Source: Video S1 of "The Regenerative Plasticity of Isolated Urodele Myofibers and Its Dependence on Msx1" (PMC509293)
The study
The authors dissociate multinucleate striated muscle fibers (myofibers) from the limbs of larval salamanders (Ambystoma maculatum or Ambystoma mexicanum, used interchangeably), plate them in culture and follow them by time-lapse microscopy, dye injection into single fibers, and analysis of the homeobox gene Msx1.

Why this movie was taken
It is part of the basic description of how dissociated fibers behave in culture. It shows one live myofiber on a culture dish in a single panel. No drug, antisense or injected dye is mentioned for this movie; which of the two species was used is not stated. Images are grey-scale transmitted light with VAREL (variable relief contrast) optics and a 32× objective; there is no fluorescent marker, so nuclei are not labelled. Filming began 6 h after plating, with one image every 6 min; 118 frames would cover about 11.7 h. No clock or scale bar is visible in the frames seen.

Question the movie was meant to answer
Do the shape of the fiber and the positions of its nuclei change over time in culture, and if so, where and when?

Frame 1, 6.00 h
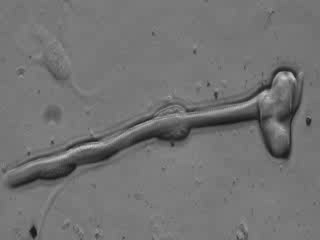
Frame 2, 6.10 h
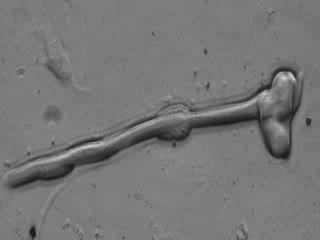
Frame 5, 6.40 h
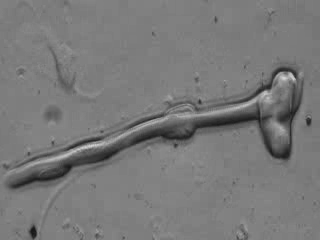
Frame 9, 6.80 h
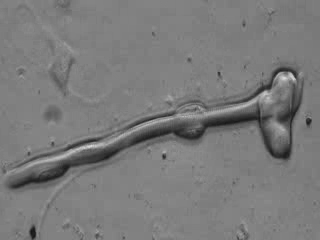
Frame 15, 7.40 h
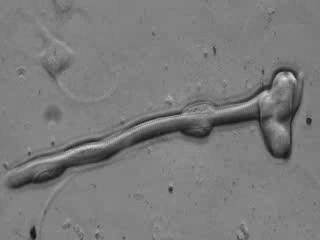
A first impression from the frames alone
Paired granular packets travel several shaft widths over a contractile shaft that does not move. Seen: two bulges on opposite flanks of the mid-shaft move together toward the lobed end from the first frames. They leave a smooth cylinder behind, while the shaft and lobed mass stay in place, so drift and whole-fiber contraction do not explain it. Known: myonuclei can be moved by microtubule motors, and satellite cells can crawl on isolated fibers. Inference: if the packets are the fiber's own nuclei with cytoplasm, a differentiated striated syncytium is relocating nuclei over long distances within hours of isolation, without losing its rod shape. If they are satellite cells, they are already mobile 6 h after plating. Both readings are interesting and the movie cannot choose between them.

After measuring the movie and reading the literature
Nuclei slide along a salamander muscle fiber
In one freshly isolated salamander muscle fiber, two bulges travel about 50-75 µm to the lobed end while the fiber stays put, which the source paper already shows and explains as migration of the fiber's own nuclei.

A muscle fiber is one large cell with many nuclei. In this movie of a single salamander limb fiber, filmed from six hours after plating, two bulges on opposite sides of the shaft travel to its lobed end. What they are cannot be tested here: this fiber has no nuclear stain, injected dye or drug, and the paper has no second movie.

The movement is real for both named bulges (2 of 2, one fiber). With the shaft straightened computationally they draw continuous diagonal tracks. The upper goes about 71 pixels by frame 43, the lower 46-54: roughly 50-75 µm, or 2.4-3.7 shaft widths, at 0.18-0.30 µm per minute. Texture inside each bulge moves with it in 12 of 12 intervals. A fixed shaft hump stays within one pixel and patch registration within 0.9 pixel, so drift and whole-fiber sliding fail.

Some measurements limit this. The bulges separate, the upper leading by about 18 pixels. The end outlines shift by up to 3-4.5 pixels. Compression freezes quiet blocks, so fine shaft texture proves nothing about immobility. A background window beside the lower bulge gave false motion in 3 of 4 intervals, possibly from its halo.

The best explanation is migration of the fiber's own nuclei. This rests on other fibers: stained nuclei sit in similar bulges, and adherent single cells were rare, 46 in 1,290 fibers, and absent from the discussed cases. Speeds resemble labelled mouse myonuclei and are below mouse muscle stem cells, a weak comparison across species. A crawling satellite cell remains possible at about 8%. The reader's two-way interpretation is partly supported: the movie alone is ambiguous, but the paper's evidence favours nuclei. Mechanism is untested here; disordered microtubules and taxol inhibition are population results.

None of this is new. The video is titled as nuclear migration, and Figure 4A marks these same bulges as nuclei entering a terminal aggregate.

What I add is small. One of four bulges, the third, advances, stops and moves back about 20 µm between frames 80 and 118; its inner texture agrees in 5 of 5 intervals. The bulge called stationary shifts about 20 pixels the other way, with weak early matches. Figure 4A's panels already show the reversal, and pausing, motile myonuclei are known. A true observation, already published and explained: low interest.

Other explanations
1. Satellite cells crawling on or under the basal lamina (about 8%). For: no stain in this movie; coherent internal texture, different speeds and reversal all fit a crawling cell too. Against: no protrusion or separate cell border resolved (low resolution); such cells are rare in these cultures; mouse muscle stem cells average 28.5 µm/h in vivo and the ex vivo 'mobile' threshold is 0.41 µm/min (PMC12917047), above these bulges, a weak cross-species argument. Deciding test, not possible here: dye injection plus DNA stain.

2. A travelling cytoplasmic swelling or local contraction wave without nuclei (about 3%). For: it too would be smooth with the shaft. Against: interior texture is carried with each bulge, and the third bulge stops and reverses.

3. Fiber sliding, drift or whole-fiber contraction (<1%). Against: hump fixed within 1 px and patches within 0.9 px. For: end outlines shift a few pixels, far less than 46-71 px.

4. Loose debris carried by flow (<1%). Against: outline continuous with the fiber; fourth bulge moves the other way.

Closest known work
Nearest: PMC509293 (opened), the source itself: same fiber, same bulges, same explanation. Left as new: only numbers (speed, lag), the unremarked reversal of one bulge, and a small shift of the one called stationary.

PMC13518885 (opened, passages): mouse myonuclei in cultured fibers, median 0.21-0.27 µm/min with pauses; same process and similar speed, but mouse, labelled nuclei, fibers grown in culture.
PMC12917047 (opened, passages): mouse muscle stem cells migrating along fibers; the rival's behaviour, faster.
PMC509311 (opened): synopsis of the source; splitting and budding, not this movement.
PMC3859928 (opened, passages): review of motor-driven myonuclear movement; no salamander fibers in the passages read.
PMC4765497 (opened, passages): newt and mouse muscle dedifferentiation; cites the source, no nuclear sliding in the passages read.
PMC4270490 (abstract only): kinesin and dynein position Drosophila myonuclei.

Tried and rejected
Automatic outer-contour detection was contaminated by debris and the lobe halo. Edge trackers for the upper bulge locked onto static structure; the lower rear-edge trace also stalled late; the third bulge's backward traces are unusable before about frame 50. The adaptive tracker underestimates the third bulge's movement as its contrast changes. Fine shaft texture was rejected as proof of immobility because of codec freezing, and its spectrum gave no clear striation period. The background control of the interior test failed in 3 of 4 intervals; the fixed-hump control passed in 4 of 4.

